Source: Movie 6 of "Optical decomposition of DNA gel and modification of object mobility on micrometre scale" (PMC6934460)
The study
The authors work with cell-free DNA gels made of Y-shaped DNA motifs joined by linker DNA. The linker ends carry a dark quencher (BBQ-650) that absorbs red light and releases the energy as heat. They test whether 660 nm laser light, shaped by a digital mirror device, changes the gel and the mobility of small objects embedded in it.

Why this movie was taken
It compares irradiation intensities. Polystyrene beads, 1.0 µm in diameter, are embedded in quencher-carrying DNA gel between a glass slide and a cover slip, at room temperature. Images are bright-field, grey-scale, with no fluorescent marker; the beads are the small dark spots. Three panels, left to right: 617.3, 851.7 and 1384.1 W/cm². There is no non-irradiated panel. The printed clock runs from 0.0 to 210.0 s over 301 frames, so about 0.7 s per movie frame. Scale bar 5.0 µm in each panel.

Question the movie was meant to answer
How do the beads in the gel behave over time under irradiation, and does this differ between the three light intensities?

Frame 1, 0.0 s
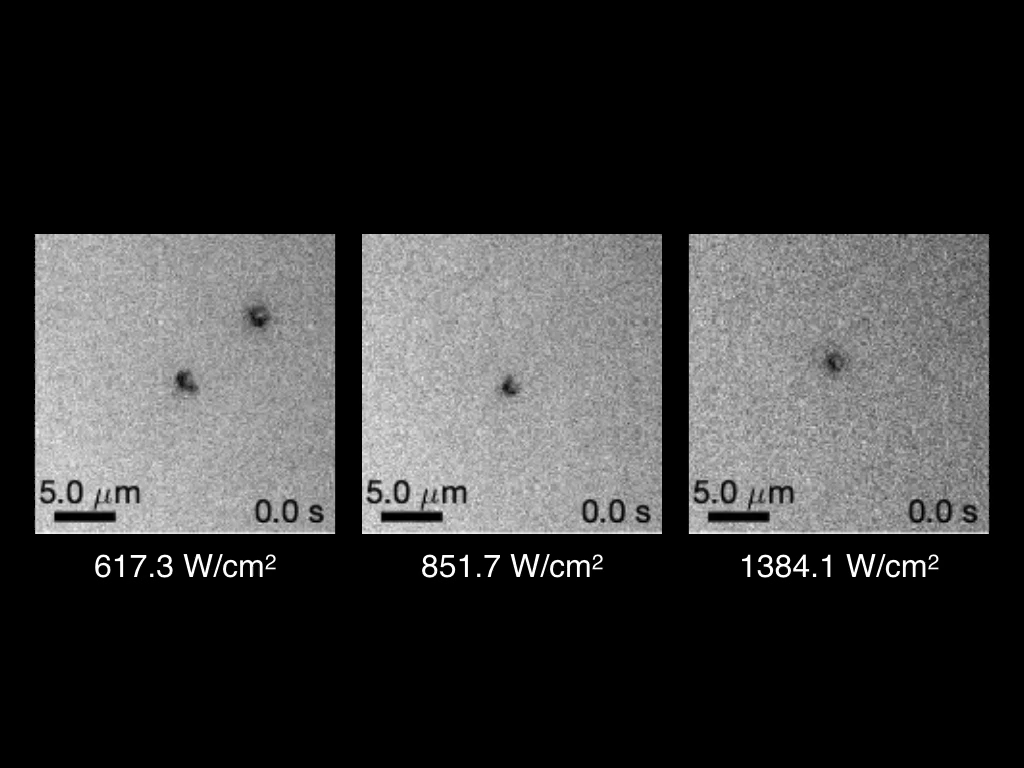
The system is a cell-free network of DNA: three-armed Y motifs are joined by linker strands through base pairing, and water fills the meshes. Those meshes are probably tens of nanometres wide, far smaller than a 1 µm bead, so an intact gel should cage each bead and leave it only a small thermal jiggle. The quencher on the linker ends absorbs 660 nm light and releases heat right where the strands pair. If local temperature passes the melting range of those junctions, crosslinks should open faster than they re-form and the network should soften or flow, freeing the beads to diffuse. Because DNA melting is cooperative, the response to intensity could be threshold-like rather than proportional.

The unlabelled gel gives no contrast of its own, so the beads are its mechanical probes: two at 617.3 W/cm² and one at each higher intensity. All are suspended singly, with no visible boundary or molten zone in the surrounding gel. A single frame cannot show whether they are caged or already mobile. Random wandering would later suggest a fluidised network, whereas shared directional drift would suggest flow, thermophoresis or stage movement. Without a non-irradiated panel, only comparison across intensities is possible.

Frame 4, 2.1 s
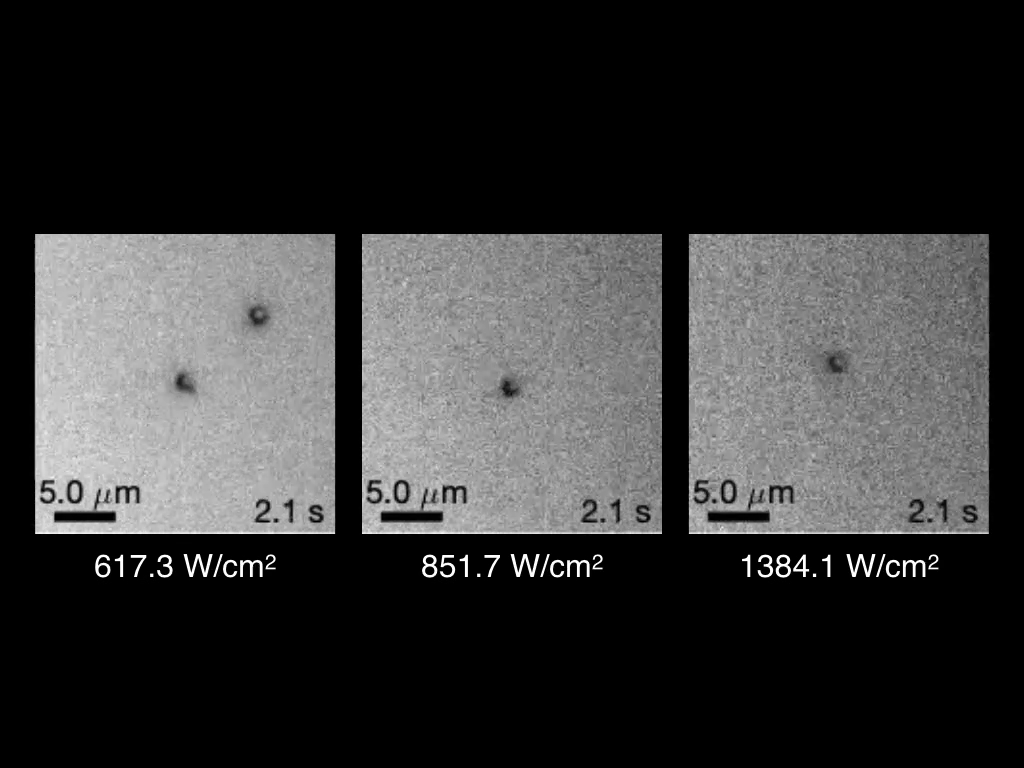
The DNA network is still holding its beads at all three intensities. Over these 2.1 s every bead stays within roughly 0.1–0.2 µm of its starting place, a fraction of its own diameter, with no difference between intensities that stands out from frame-to-frame noise. A free 1 µm bead in room-temperature water would typically wander nearly 2 µm in this time, so the surroundings are not behaving like water. Either enough Y-linker junctions remain paired to cage the beads, or the network has begun to relax but is still very viscous; so short an interval cannot separate these.

Slow warming is an unlikely reason for the stillness if the laser is already on, because heat spreads across micrometres of water within milliseconds. Junction opening and network rearrangement could still lag behind. The small changes in the beads' bright centres are too inconsistent to show movement in depth, and no shared drift is evident.

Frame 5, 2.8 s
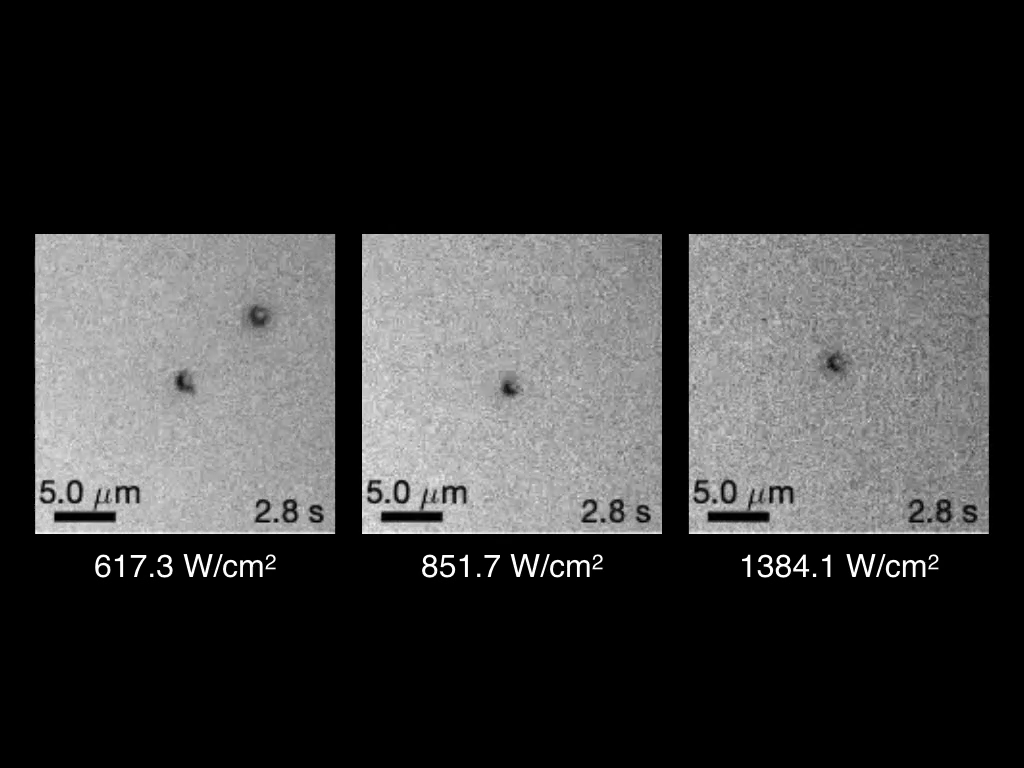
The DNA network did not visibly change over this single 0.7 s step, and it still holds the beads at all three intensities. Each bead stays within about 0.1–0.2 µm of its previous position, including the one at 1384.1 W/cm², whose slight shift is no larger than the uncertainty in locating its centre. A free bead in room-temperature water would typically move about 1 µm in this time, so the beads' surroundings remain strongly restraining, even where the light is strongest.

This extends the earlier stillness without separating a caging gel from a very viscous, partly opened one: slow creep would be hidden in steps this small. The altered dark crescent in the bead at 851.7 W/cm² is probably image compression and noise rather than rotation or movement in depth. Longer intervals are needed to show whether displacement keeps growing, as in a fluidised network, or levels off, as in a cage.

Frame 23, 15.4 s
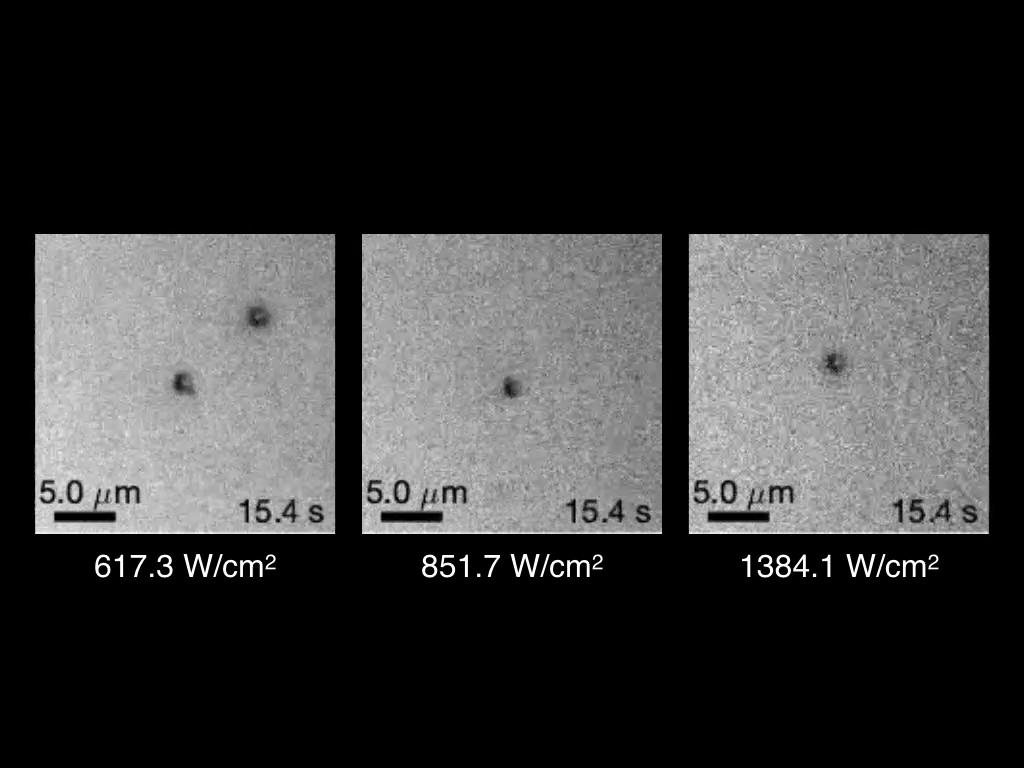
The DNA network still restrains its beads at all three intensities, now over an interval long enough to mean more. In 12.6 s each bead ends within about 0.2 µm of where it began, whereas a free bead in room-temperature water would typically wander nearly 5 µm. If the surroundings were simply a liquid, they would have to be at least several hundred times more viscous than water.

Displacement has not clearly grown beyond that of the first seconds, which leans toward caging by junctions that remain paired, or re-pair as fast as they open. Very slow creep is still possible: the lower bead at 617.3 W/cm² and the bead at 851.7 W/cm² may have shifted slightly, in different directions, but barely beyond centring error. The bead at 1384.1 W/cm² is no more mobile, so no intensity effect is visible yet. Either local heating leaves enough crosslinks intact, or the network loosens more slowly than this.

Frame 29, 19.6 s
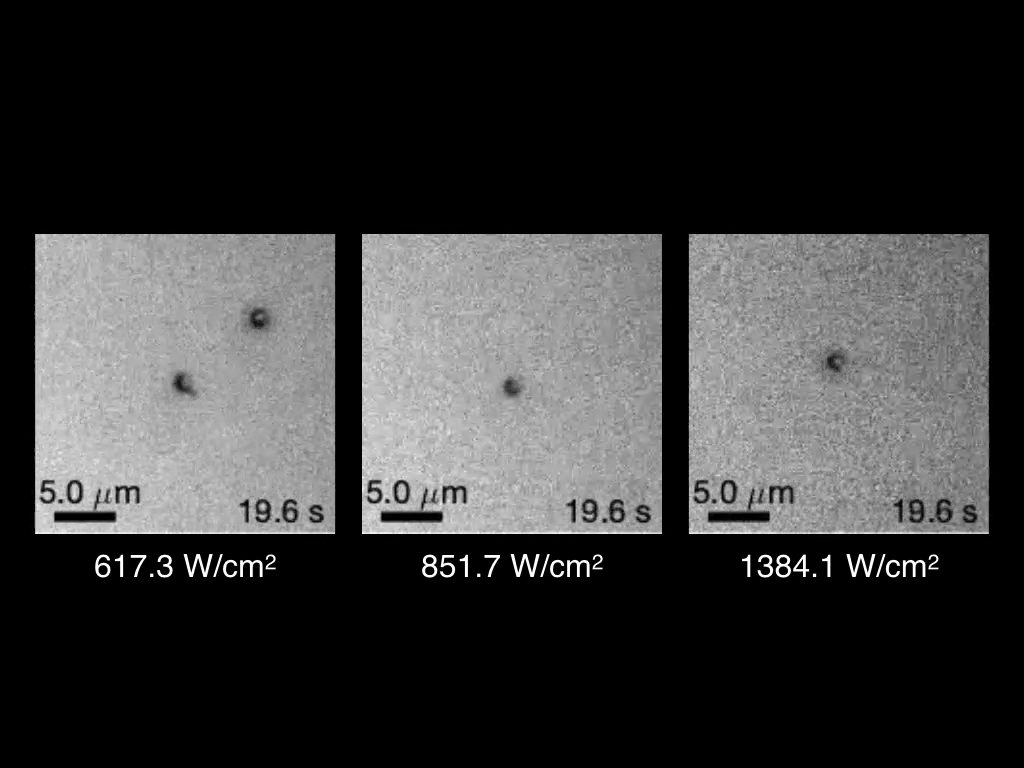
The DNA network still restrains its beads at all three intensities over these 4.2 s. Net displacement stays within about 0.2 µm, where a free bead in water would typically wander nearly 3 µm. The upper bead at 617.3 W/cm² may have shifted slightly, but no more than its centre can be located, and its neighbour did not move with it, so there is no sign of shared drift. The bead at 851.7 W/cm² adds about 0.1 µm in the direction it was already taking, some 0.2 µm since the start, so very slow creep or drift is becoming more likely there. Elsewhere no trend has built up, which leans toward caging.

The lower bead at 617.3 W/cm² adds a hint about rotation: a small dark projection on one side, probably an attached fragment, has kept its direction since the start. A free bead this size would reorient within about a second, so the gel probably grips it against turning as well. At 1384.1 W/cm² the bead's centre flickers without a trend, so stronger irradiation has still not measurably freed it.

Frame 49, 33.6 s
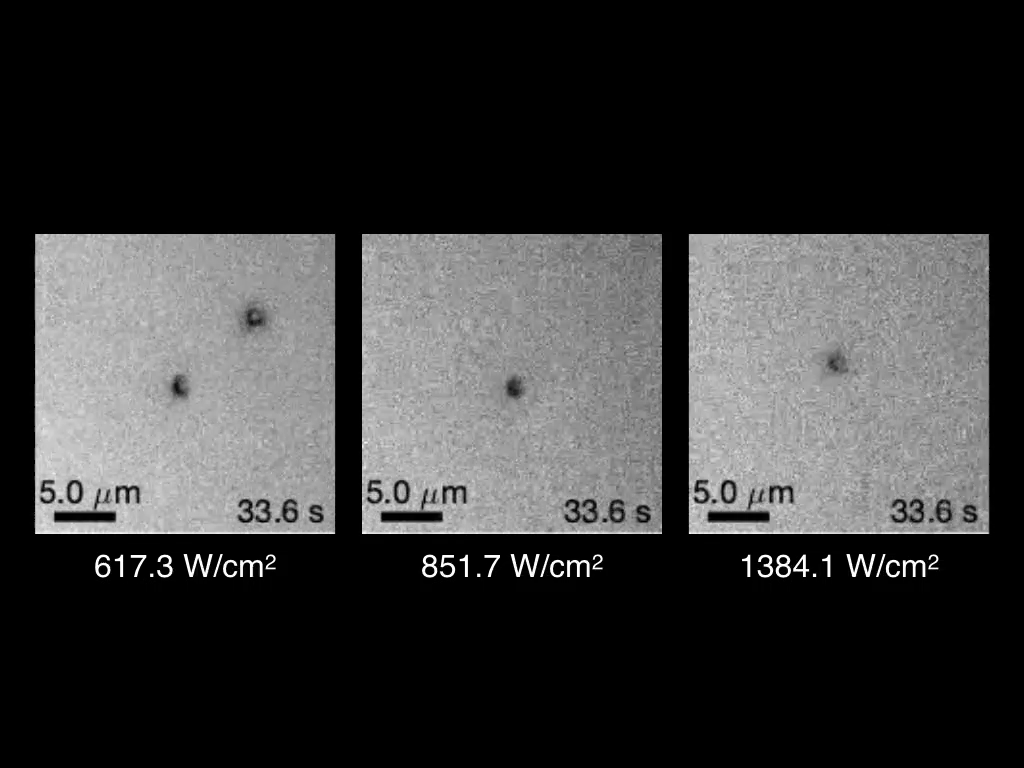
The DNA network still restrains its beads strongly, but at 617.3 W/cm² it may be starting to yield. The lower bead's projection, which had kept its direction since the start, tilts a little after about 21 s, vanishes between 23.1 and 23.8 s and does not return. The fragment probably came loose, or the bead turned it out of view; either suggests some local give. In a companion recording without irradiation, a bead with a similar projection keeps it throughout.

Both beads at 617.3 W/cm² also shift about 0.3–0.4 µm in these 14 s, against nearly 5 µm for a typical free bead in water. They share a sideways component, so gel flow or slight stage drift could explain much of this creep; only their vertical motion differs, by a small amount.

The bead at 851.7 W/cm² creeps another 0.2 µm the same way as before, at roughly 0.015 µm/s, hardly faster than the shared drift in that dark recording. The one at 1384.1 W/cm² wavers without a lasting shift, and its paler look at the end is too brief to show movement in depth. Mobility therefore does not rise with intensity so far.

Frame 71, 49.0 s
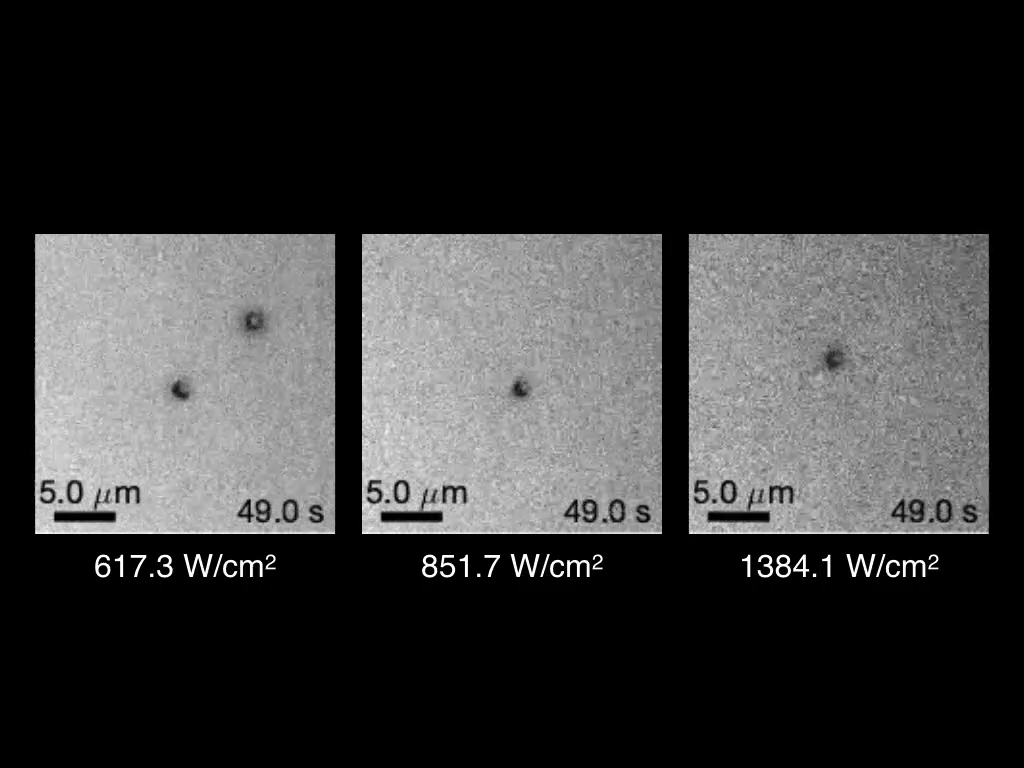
The DNA network still restrains all four beads, but at 851.7 W/cm² it now appears to be yielding. That bead creeps about half a micrometre over the 15.4 s, in the direction it has taken from the first seconds and at about twice its earlier speed, yet only a tenth of a free bead's typical wander in water. It advances in small steps with almost no to-and-fro scatter. Heated junctions that open and re-pair elsewhere would allow such slow rearrangement; so steady a path could equally be gel flow or stage drift. In a companion recording without irradiation drift is only about 0.01 µm/s, against 0.03 µm/s here, which makes drift alone less likely.

At 617.3 W/cm² both beads shift about 0.3 µm the same way while their spacing barely changes, so the surrounding gel or stage probably moved together. This weakens the case for independent creep there. The upper bead's paler centre and broader halo hint at slight movement in depth.

At 1384.1 W/cm² the bead's to-and-fro steps widen, reaching about 0.35 µm, and it shifts roughly 0.3–0.4 µm in the last seconds. Its cage may be loosening, but it is too early to call a trend.

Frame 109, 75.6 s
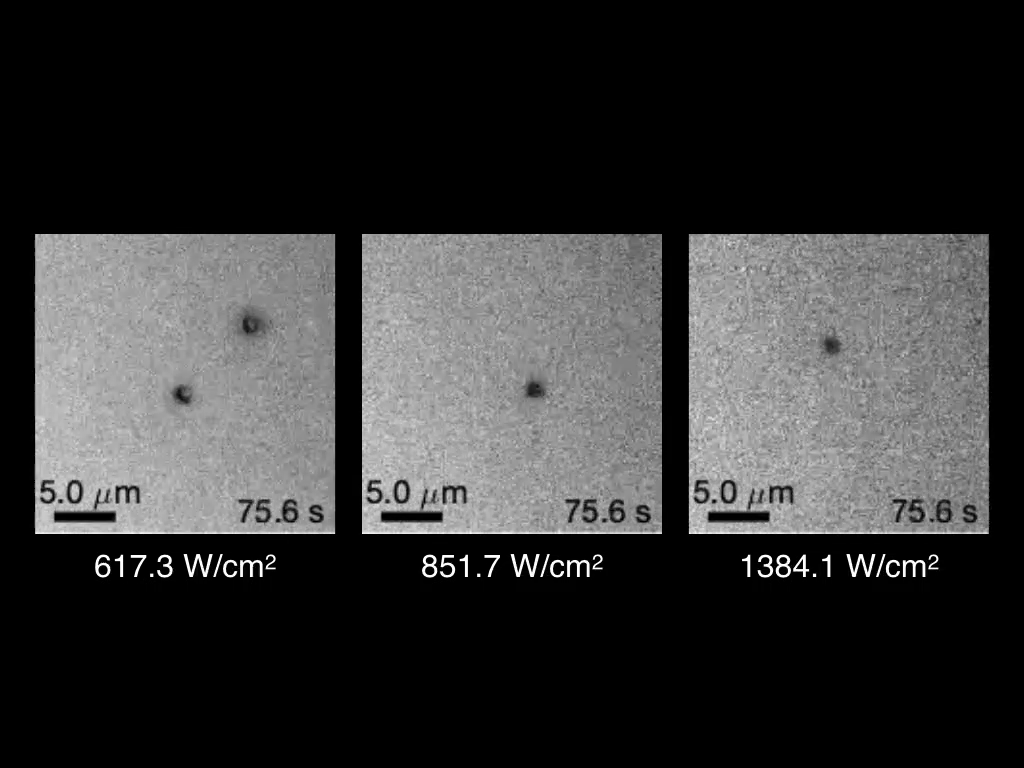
The DNA network at 1384.1 W/cm² now behaves more like a viscous fluid than a cage. Its bead runs about 1.7 µm within roughly 4 s, lingers, then goes about 1 µm partly back and turns again, ending about 1.1 µm from its start. The run is built from several steps of 0.6 µm or less, which argues against a single stage jump, and the reversals fit random wandering better than steady flow. The steps suggest mobility perhaps ten to fifteen times below that in water, probably because heated junctions now open often enough for the network to rearrange. The late shift at 49.0 s may have been its onset.

The bead at 851.7 W/cm² creeps about 1.2 µm along a nearly straight sideways path at about 0.05 µm/s, with scatter no larger than centring error. That is flow-like motion rather than diffusion, and several times faster than the drift in the companion recording without irradiation. At 617.3 W/cm² each bead moves 0.3–0.4 µm and their spacing changes by under 0.2 µm, no more than a pair varies in that dark recording, so local yielding is not shown there. An intensity effect is therefore emerging, as a change in the kind of motion and after a delay.

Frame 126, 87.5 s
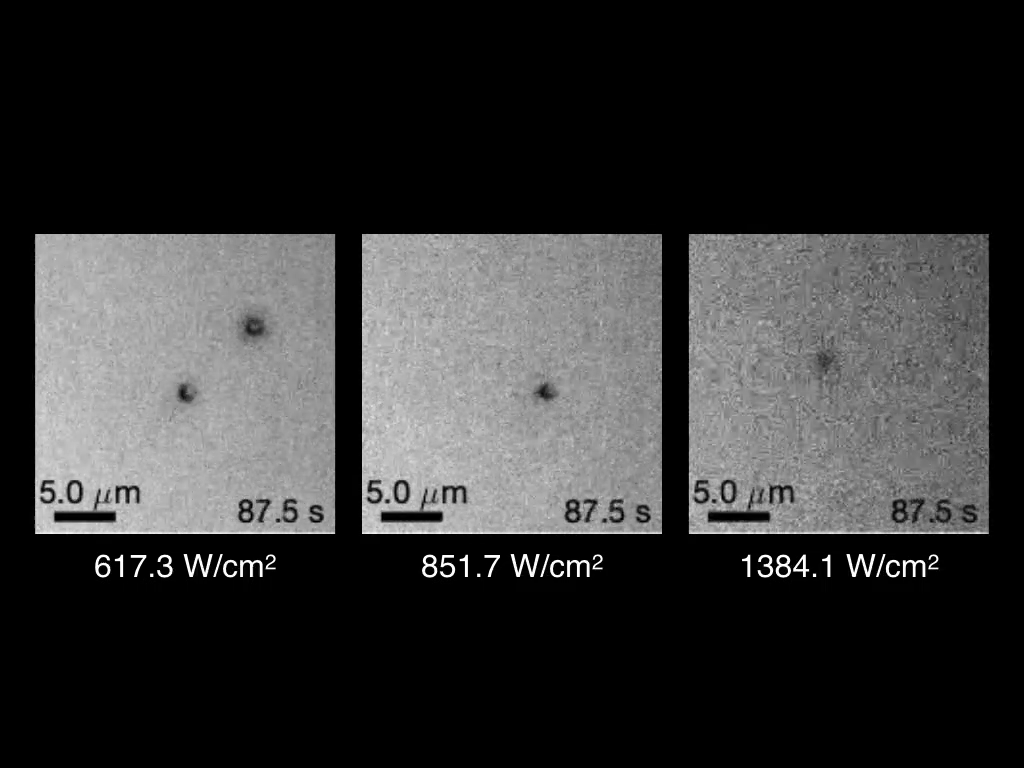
At 1384.1 W/cm² the DNA network no longer cages its bead. The bead changes direction repeatedly, with shifts of roughly 0.5–1.5 µm every 2 s but a net move of only about 1.4 µm over 11.9 s. These reversals strengthen the case for diffusion over one-way flow. The steps imply mobility perhaps five or six times below that in water, though so short a track makes a rough estimate. The bead also turns pale and blurred from about 80 s and only partly recovers, probably because it now wanders in depth too; a focus shift is possible. Heated junctions probably open faster than they can re-form a lasting cage.

The bead at 851.7 W/cm² keeps creeping the same way, about 0.9 µm at roughly one and a half times its previous speed, without reversals. That gel seems to flow or drift rather than let the bead diffuse. At 617.3 W/cm² each bead moves only about 0.3 µm, but they draw about 0.2–0.3 µm closer. Stage drift cannot change their spacing, so slight local yielding is possible, though a pair in a companion recording without irradiation varies by a similar amount over minutes.

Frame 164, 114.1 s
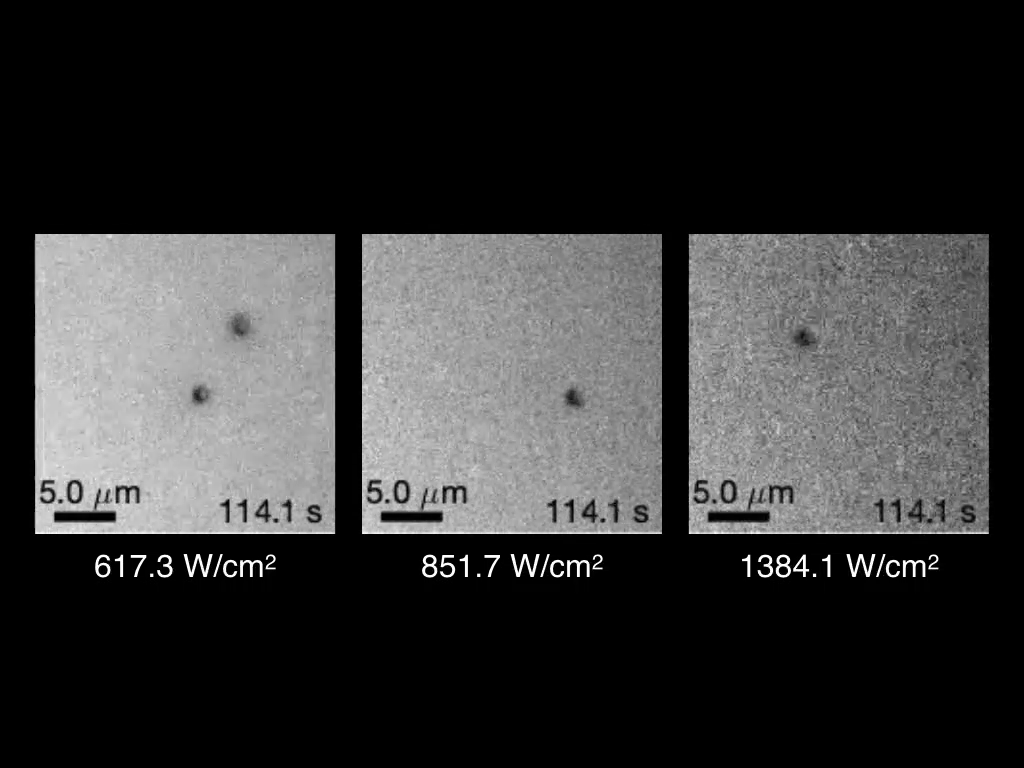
At 617.3 W/cm² the DNA network is now clearly yielding as well. Its two beads creep about 1.1 µm each in opposite sideways directions, shrinking their spacing from about 7.8 to 6.5 µm. Stage drift cannot do that, and a pair in a companion recording without irradiation keeps its spacing within about half a micrometre for 210 s. The gel between the beads is therefore probably rearranging or flowing inward as junctions open and re-pair; direct attraction across so wide a gap is unlikely. The upper bead also loses its bright centre at the end, perhaps through movement in depth.

The bead at 851.7 W/cm² travels another 2.4 µm along its old path at a nearly constant speed of about 0.09 µm/s. Its scatter about that path is so small that any diffusion must be at least a hundred times slower than in water, so this is flow or drift. At 1384.1 W/cm² the bead still takes irregular, partly reversing steps of 0.3–1.4 µm, though it ends 2.6 µm away, with mobility roughly six to ten times below water. It darkens again, consistent with wandering back into focus. Lower intensity thus seems to delay and slow yielding rather than prevent it.

